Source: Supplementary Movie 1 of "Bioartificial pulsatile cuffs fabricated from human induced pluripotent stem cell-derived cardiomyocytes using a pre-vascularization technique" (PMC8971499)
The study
The authors try to prepare a vascular bed in living rats, to support stacked sheets of human iPSC-derived heart muscle cells. A gelatin sheet, with or without growth factors (VEGF and FGF-2), is laid on the superficial femoral artery and vein, wrapped in a porous membrane and left in the body for 3 weeks; in some groups the artery is tied off beyond the gelatin after 2 weeks.

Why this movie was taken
It belongs to the tests of flow in the vascular bed on day 21, before any heart cells are added. Fluorescent beads (4 µm, yellow-green) are given through a catheter passed down the abdominal aorta towards the bed; their green signal marks where injected fluid goes. The caption says only "movie 1". Not stated: which group is filmed, whether more than one is shown, the microscope, the frame interval and the scale. The thin bluish lines in the first frame are not identified.

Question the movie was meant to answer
Do beads injected into the artery enter the gelatin region, and if so where and in what pattern?

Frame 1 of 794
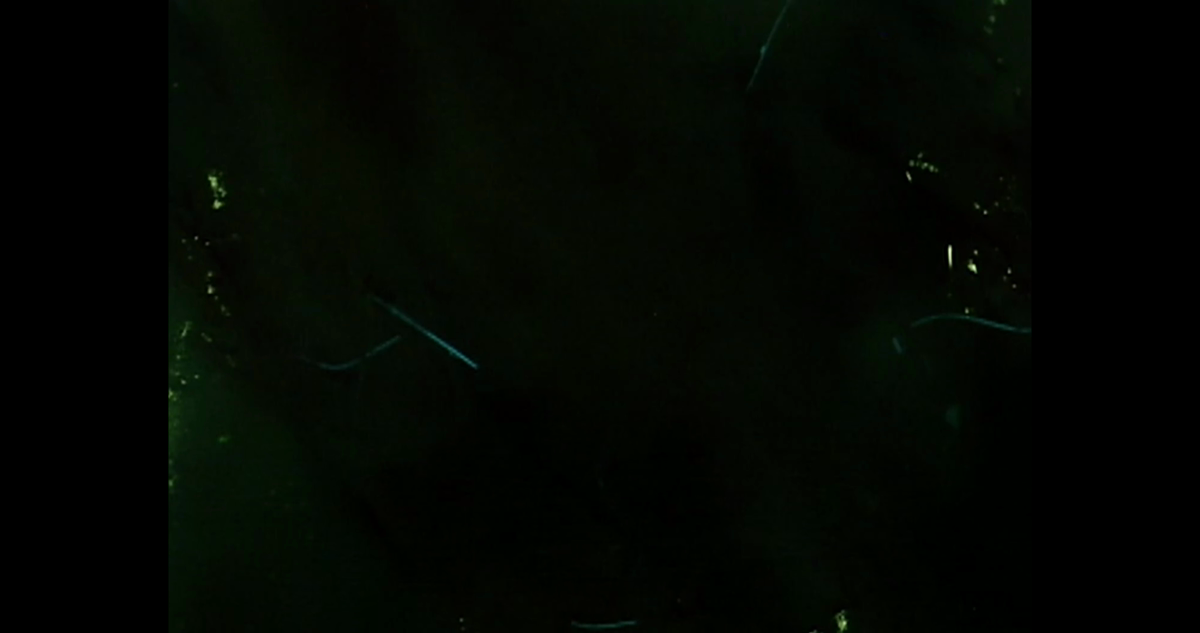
The tissue is a three-week-old graft bed around a rat's superficial femoral artery and vein, and it shows no recognisable bead-filled vessel yet. In such implants, host macrophages and fibroblasts typically invade and remodel the gelatin while endothelial cells sprout from existing vessels. VEGF drives endothelial sprouting and permeability, and FGF-2 supports endothelial and mural cell growth, though whether this animal received either is not stated. Sprouts become useful only once their lumens join an arterial inlet to a venous outlet. Tying the artery beyond the gelatin, if done here, should remove the easy route down the leg and push blood into side branches feeding the bed.

The beads test that connection. At 4 µm they are smaller than a rat red cell, so they should travel through open capillaries but not cross an intact wall; branching signal would mean perfused lumens, whereas a spreading pool would suggest leakage.

For now the tissue gives only a weak, diffuse glow, probably autofluorescence or scattered light, without a branching pattern. Darker bands may be blood-rich vessels or muscle, or just folds. The sharp, isolated lines do not branch or join like a network and are probably fibres or suture, so I would not count them as perfused vessels.

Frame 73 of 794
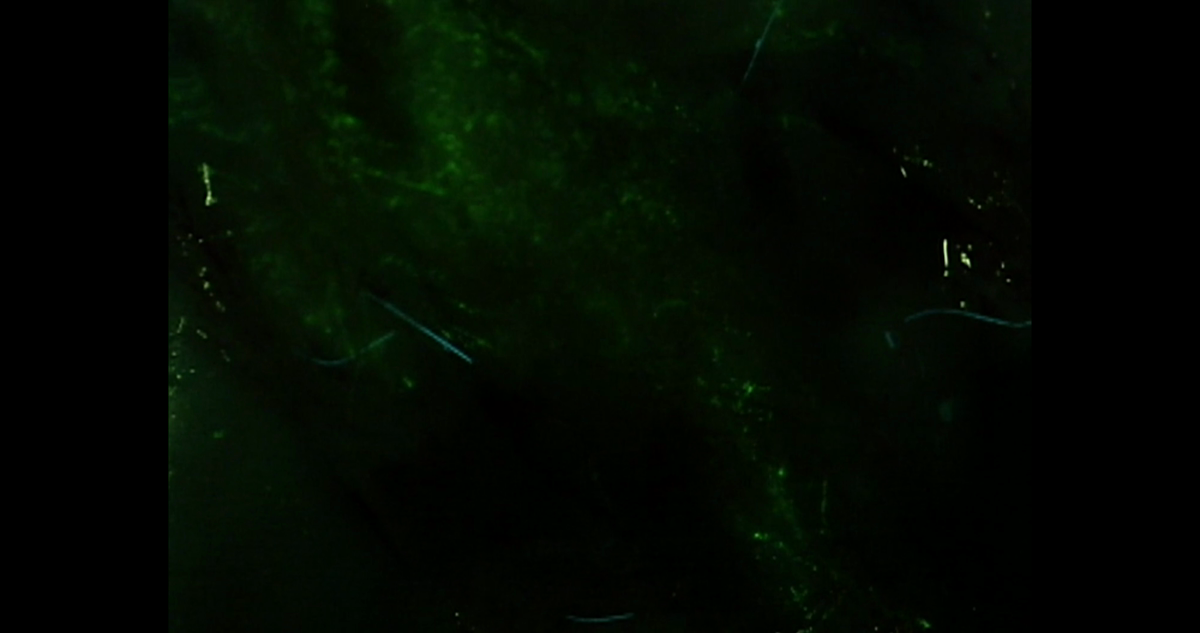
Injected beads have now reached the tissue, so at least part of it has open lumens connected to the artery. They arrive in order along the bundle, not everywhere at once. A blurred patch and a short, straight streak light up first, around frames 47 to 51. A narrow, nearly straight trunk then carries signal away from the patch and shines as one bright streak in the band at the opposite end by frame 57. Spots and short streaks follow at many sites, and the patch brightens and broadens. This sequence fits an artery delivering beads from a proximal patch to a distal band and then into side branches. It fits poorly with one pool spreading from a leak.

The later streaks are probably small vessels running along the surface, and the spots bead clusters or vessels seen end-on. The haze is probably beads in deeper, out-of-focus vessels, though local leakage is not excluded. The large dark area beside the band stays unfilled, so perfusion is patchy. The gelatin's edges are unmarked, so some of these vessels may belong to neighbouring muscle. The sharp lines did not change as beads arrived, supporting their reading as fibres or suture.

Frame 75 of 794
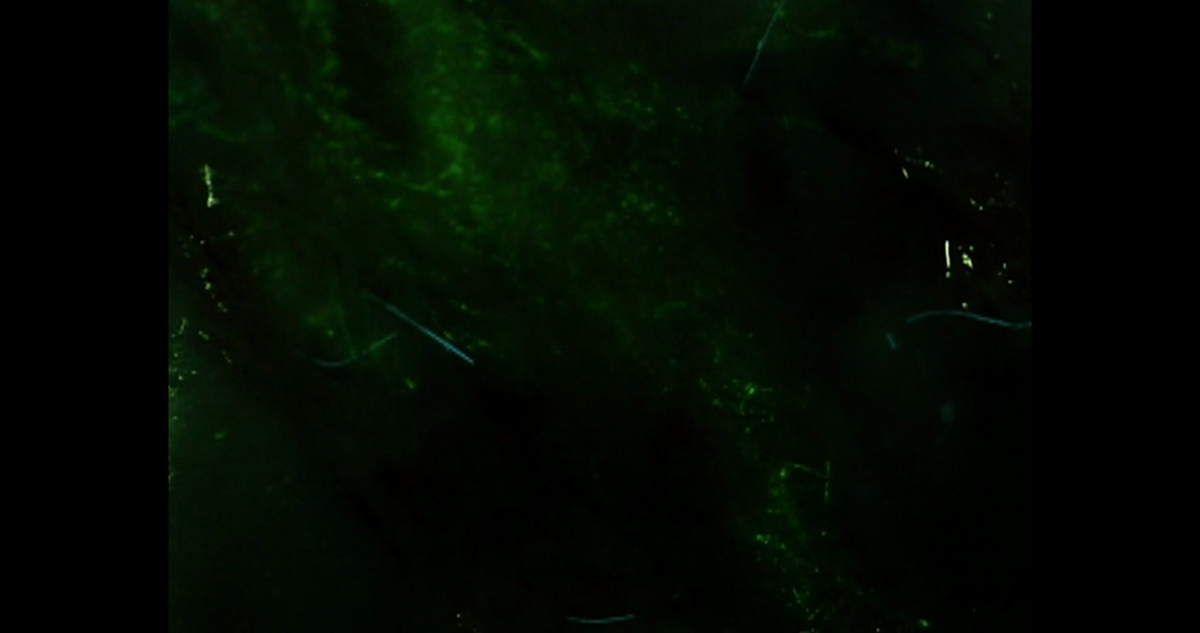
Beads are still filling much the same paths, with no sign of a new region being perfused over these two frames. The clearest addition is in the distal-looking band, where a short transverse trace now runs toward the upright streak and appears to meet it. That angled junction is what a small branching vessel would look like, and it slightly strengthens the case for beads inside lumens there. A bead moving during the exposure could also draw such a line, so one appearance does not establish a lasting connection.

In the first patch, the main streak keeps its course while its bright points look slightly rearranged, probably because beads are passing along a fixed lumen, though I cannot track single beads. The haze has not obviously spread and the large dark area stays unfilled, which gives no support to a growing leak, but the interval is too short to exclude slow leakage.

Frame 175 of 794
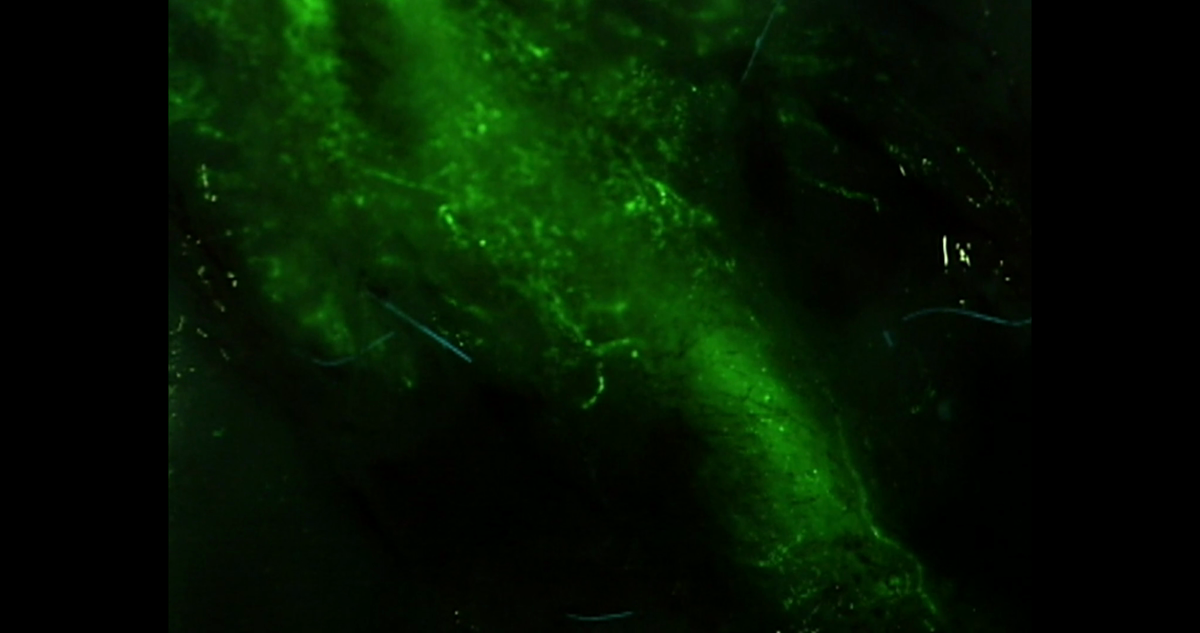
Arterial beads are now filling the bed in overlapping phases. After the first small paths lit, a broad, smooth glow spreads along the distal band from its central end outward, mostly between frames 79 and 91, in the same direction as the earlier trunk. With the brightening patch it then forms a nearly continuous column. It probably reflects beads in a larger, deeper vessel, perhaps a femoral vessel, or in many vessels out of focus. Because small paths lit before it, this glow cannot be the supply of all of them.

The earlier angled junction is still there at frame 79, and beads then sit along its transverse arm until about 89, when the glow hides it. It was therefore probably a real small branch.

More slowly, fine winding vessels resolve along the column's flanks. At the margin of the dark area a curved vessel lights from about frame 141. Its side branch lights first at the deep tip and then fills toward the curved vessel, twice by frame 175, so it probably drains into that vessel. A thin, forking vessel appears beside the distal band, with faint dotted tracks in the darker tissue beyond it. Most of the large dark area remains unfilled, which argues against broad leakage, though local leakage remains possible.

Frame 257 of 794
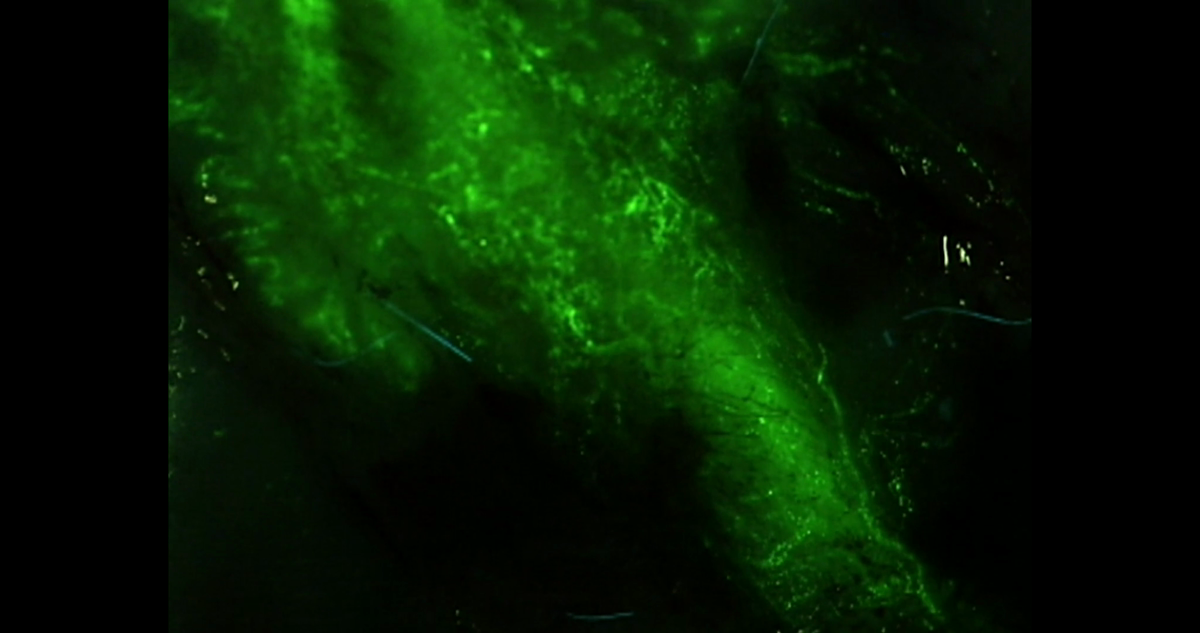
The bed's small vessels are still filling, while some already lit are losing their beads, so at least part of this network carries through-flow. In the central column, separate winding segments gradually join into a denser, looping mesh, especially above the margin of the dark area. Such tortuosity is common in newly formed or remodelling capillary beds, but without the gelatin's edges I cannot call these vessels new.

The curved vessel at that margin takes another train of beads from its side branch, again from the deep tip toward the fork, then dims, faintly returns and is barely traceable by the end. The beads were washed onward, which argues against simple trapping or leakage there.

Beside the distal band, a dense train of beads moves along the thin vessel between about frames 190 and 235, from its distal end toward the centre. That is opposite to the first arterial arrival, so this is probably a returning vein, although a recurrent arterial branch could run the same way. Dotted tracks appear in the tissue outside it, and short, comb-like vessels become clearer along the opposite flank. A few dotted traces enter the dark area's edge, but its interior remains unperfused by beads.

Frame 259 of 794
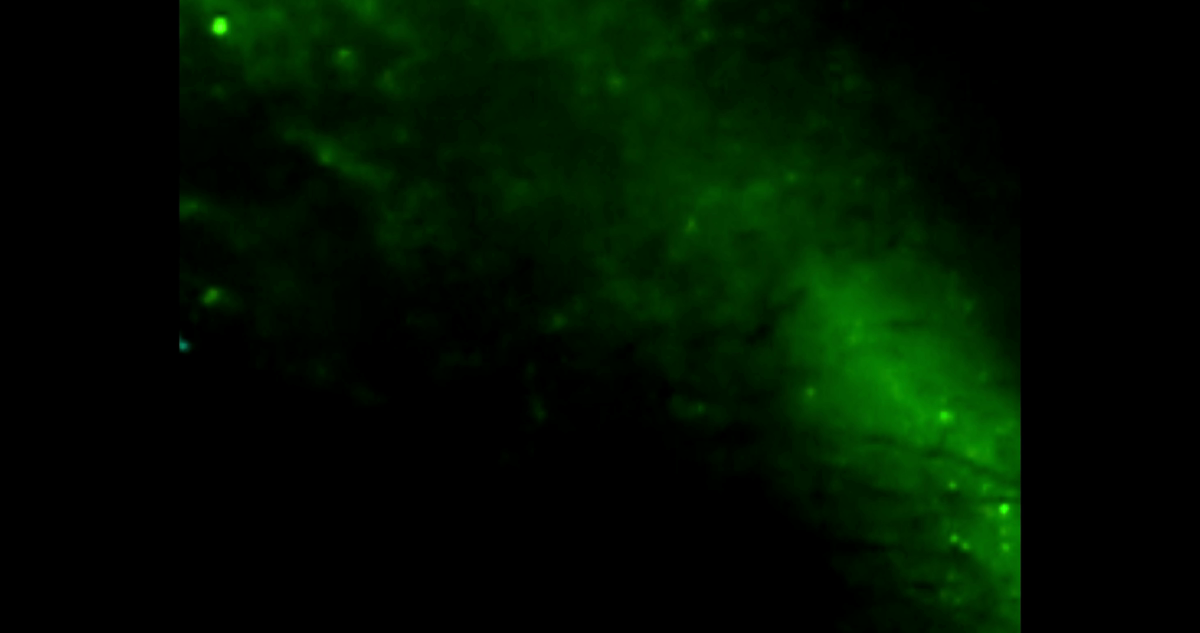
The bed did not lose its small-vessel network here. The movie has cut to a magnified view, about 2.7 times larger, of the junction between the central column and the distal band, and has gone back in time to an early stage of the same injection, near frame 125. The same tissue is dimmer and the mesh missing because beads have not yet filled those vessels, so this is neither washout nor vessel closure.

The distal band already shows its broad, smooth glow, crossed by the thin dark lines of the wider view. Because these lines stand out against the glow, at least part of its source probably lies beneath them, supporting beads in a deeper vessel or vessel layer. The lines may be small blood-filled vessels without beads, absorbing light, but connective-tissue or muscle fibres would look similar.

A few discrete spots, probably single beads or small clusters, lie over the band and in the column, without tracing a continuous lumen. The neighbouring dark area remains unfilled. Two frames across a cut cannot show whether these spots are flowing or lodged.

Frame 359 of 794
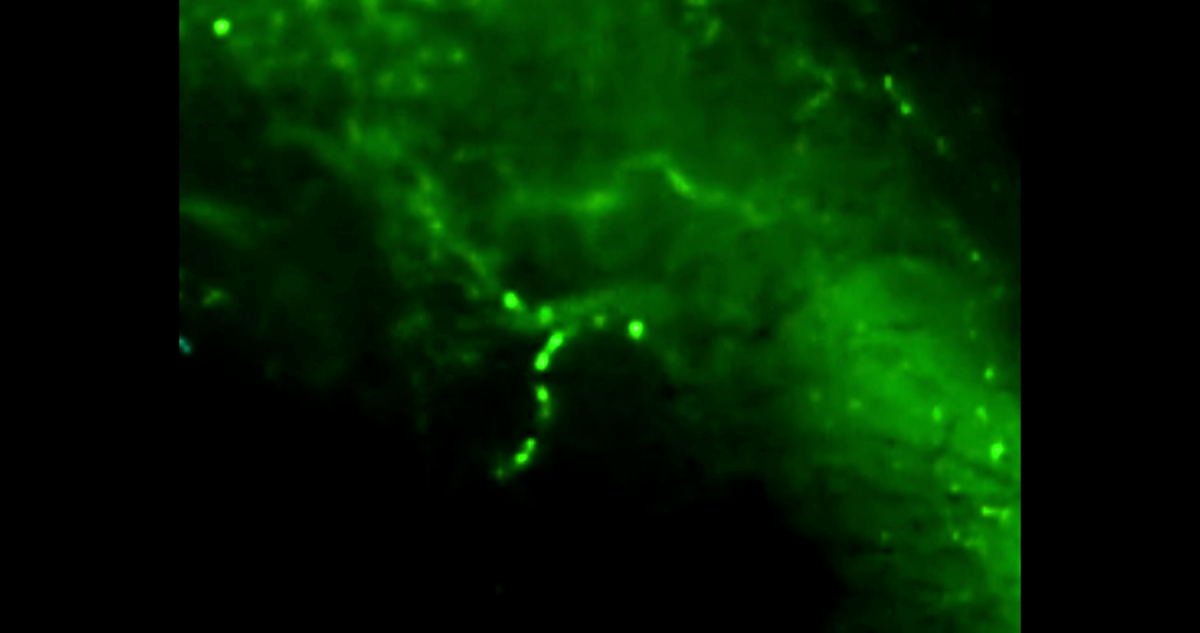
Beads are now seen draining from a small side branch into the arched vessel at the margin of the dark area. This close-up replays, at nearly half speed, the curved-vessel events of the wider view, so it is finer detail and not independent confirmation. The arch lights from the fork toward the distal band, and beads then run down its far limb. The side branch lights first at its deep tip, in the dark edge, and beads string up to the fork. It almost empties, then a second train enters at the tip and takes the same route, ending as a row of separate spots. Beads keep to one path without leaving a halo, which fits an open lumen far better than leakage.

An oblique vessel probably feeds the same fork from the mesh side, so two streams meet and leave by one channel. Direction at branch points is used to tell arterioles from venules in rat brain (PMC3938546); converging flow here suggests the arch is a collecting venule, although a link between two arterial branches is possible. A blurrier, probably deeper winding vessel also carries a front toward the distal band. One bright spot far from the fork stays put throughout, so some beads may have lodged.

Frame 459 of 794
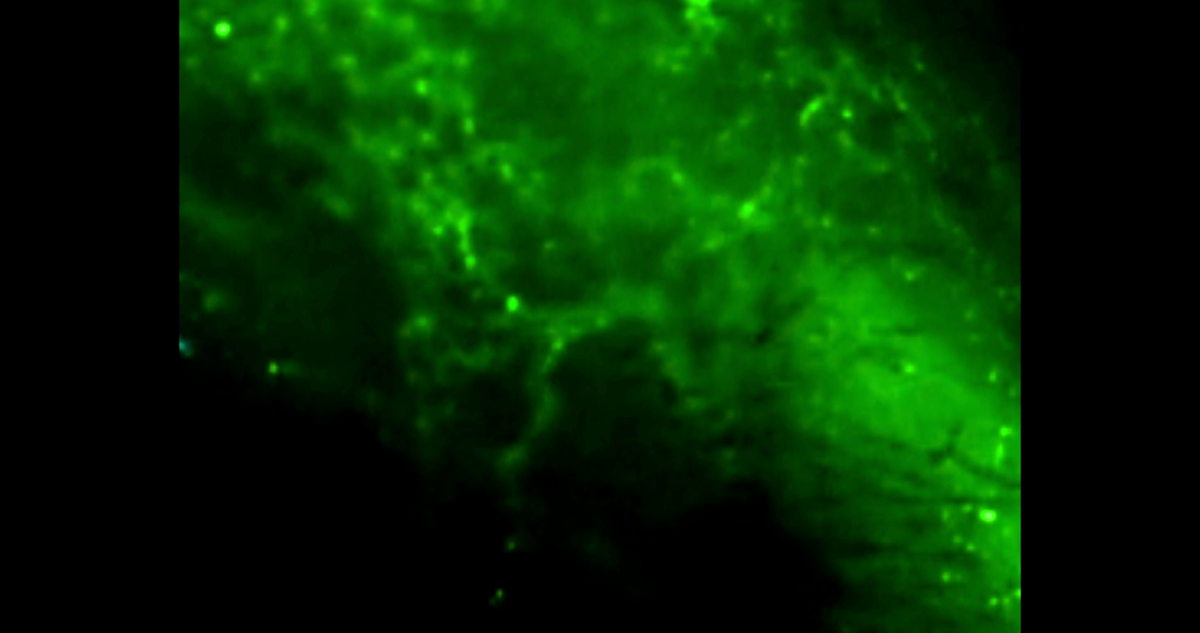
The bed is shifting from a few strongly lit channels to broad filling of its fine network. The arch takes one more dense pulse of beads, then settles to a dim, continuous trace, while the winding vessel's bright segment moves toward the distal band before fading. Its side branch nearly empties and faintly refills along the same course, again fitting through-flow.

Meanwhile the mesh beside the arch, small loops at the dark area's margin and vessels beyond the winding channel gain granular signal. These are probably smaller or later-supplied capillaries receiving beads, perhaps recirculating ones. The general glow also rises, so deep filling or some leakage remains possible.

A few late spots lie beyond the branch's former end, roughly in line with it, so the dark interior is sparsely reached rather than wholly unperfused. One bead or cluster beside the fork never moves and has probably lodged. Across the distal band, a dark line now appears forked, favouring a bead-free blood vessel over a fibre.

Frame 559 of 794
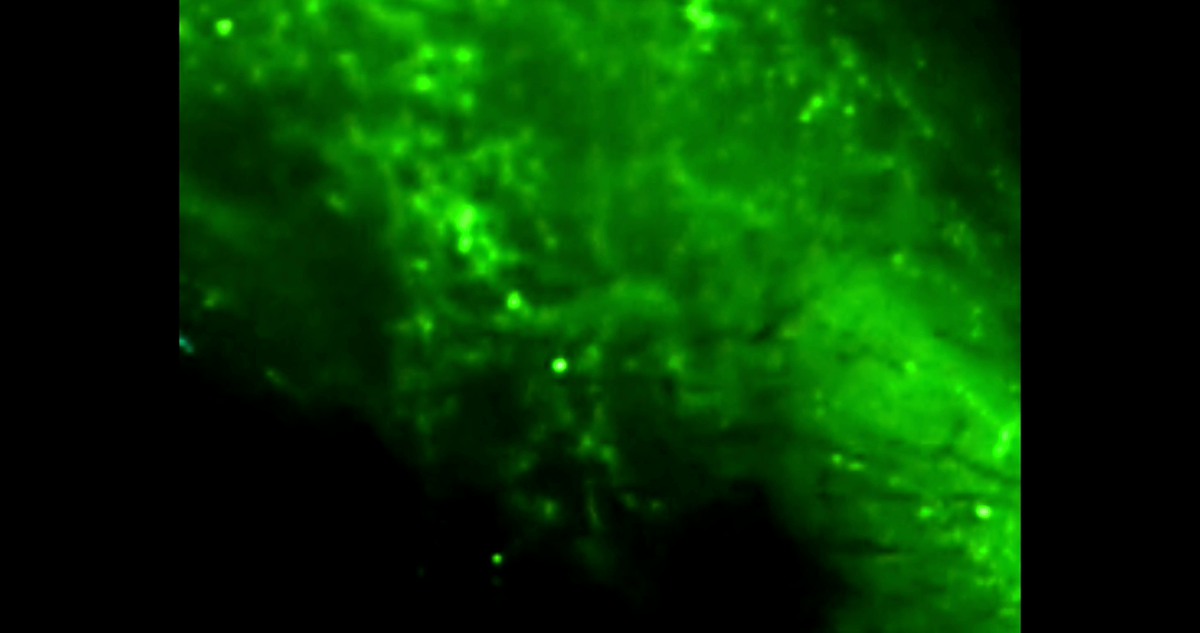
Beads now use a second small vessel at the edge of the dark area, draining the same way as the first. From about frame 500 the close-up passes the point where the wider view ended, so this filling is new. The earlier side branch nearly empties, then a roughly parallel, vertical vessel lights as a short streak deep in the dark tissue. Its front advances steadily, reaches the near side of the arch by about frame 543, and the trace then breaks into separate spots. The bright segments slide along the vessel from deep tissue toward the arch, so it probably joins the side branch as a second tributary. The dark margin is thus better supplied than it first looked, from vessels that lie deeper or beyond this focus.

In the mesh beside the arch, a beaded chain thickens into a dense cluster that stays bright while the side branch clears. Beads are probably slowing, clumping or lodging there, although continued filling of overlapping capillaries is possible. The long-stationary bead beside it remains, and a second bright spot appears between the two vessels and holds its place, too late to judge. The arch keeps a dim, continuous trace.

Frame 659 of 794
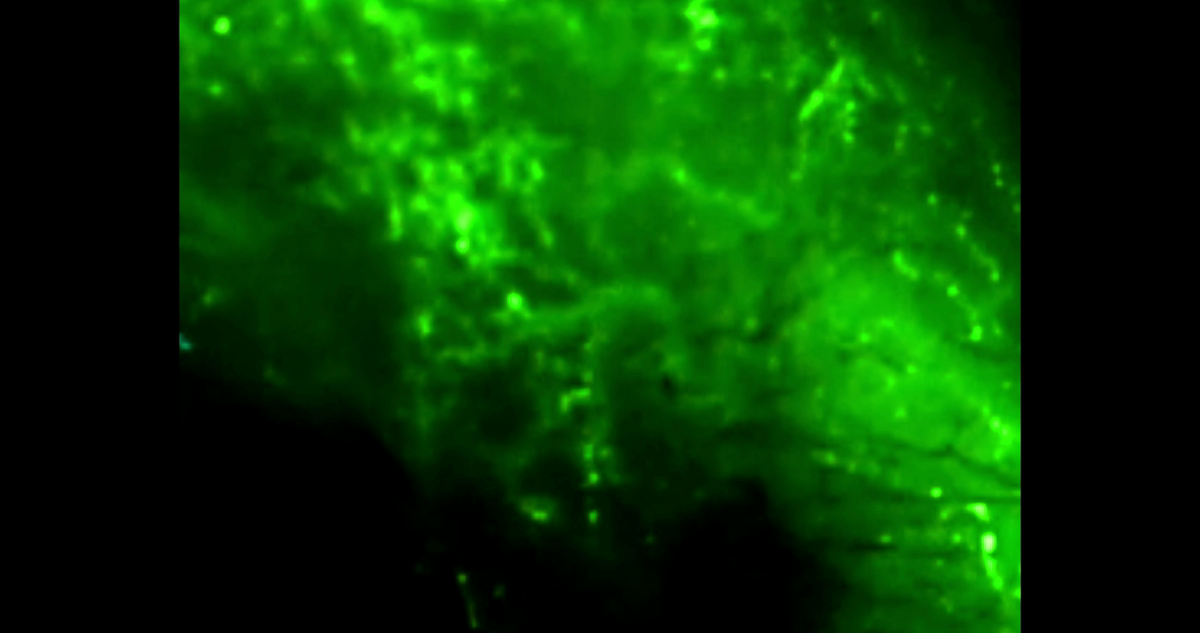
Beads are now reaching more small vessels at once, while some stay put in the central mesh. At the dark margin the original side branch lights again as a curved, beaded arc, now with a short extension beyond its former tip, and overlaps in time with the neighbouring vertical vessel before fading. The two can therefore carry beads together rather than strictly alternating. In the vertical vessel, successive faint trains still move from deep tissue toward the arch. The bright spot between them is gone by about frame 587, so it had not lodged permanently. The long-stationary bead remains, as do the bright cores of the mesh cluster, strengthening the case for local trapping there.

Deep in the dark area, one bright spot creeps steadily farther away from the arch until about frame 645, much more slowly than beads in the vertical vessel. It may mark a sluggish vessel leading elsewhere, though a bead rolling outside a lumen is possible. A separate short line, probably a sparsely supplied vessel, appears beside its track.

A thin trace briefly links the streak beyond the winding vessel to that vessel's course, suggesting a connecting capillary, though overlap at different depths could look similar. Beaded chains also appear along the distal band's flanks. The late overall brightening of the mesh could be focus as much as filling.

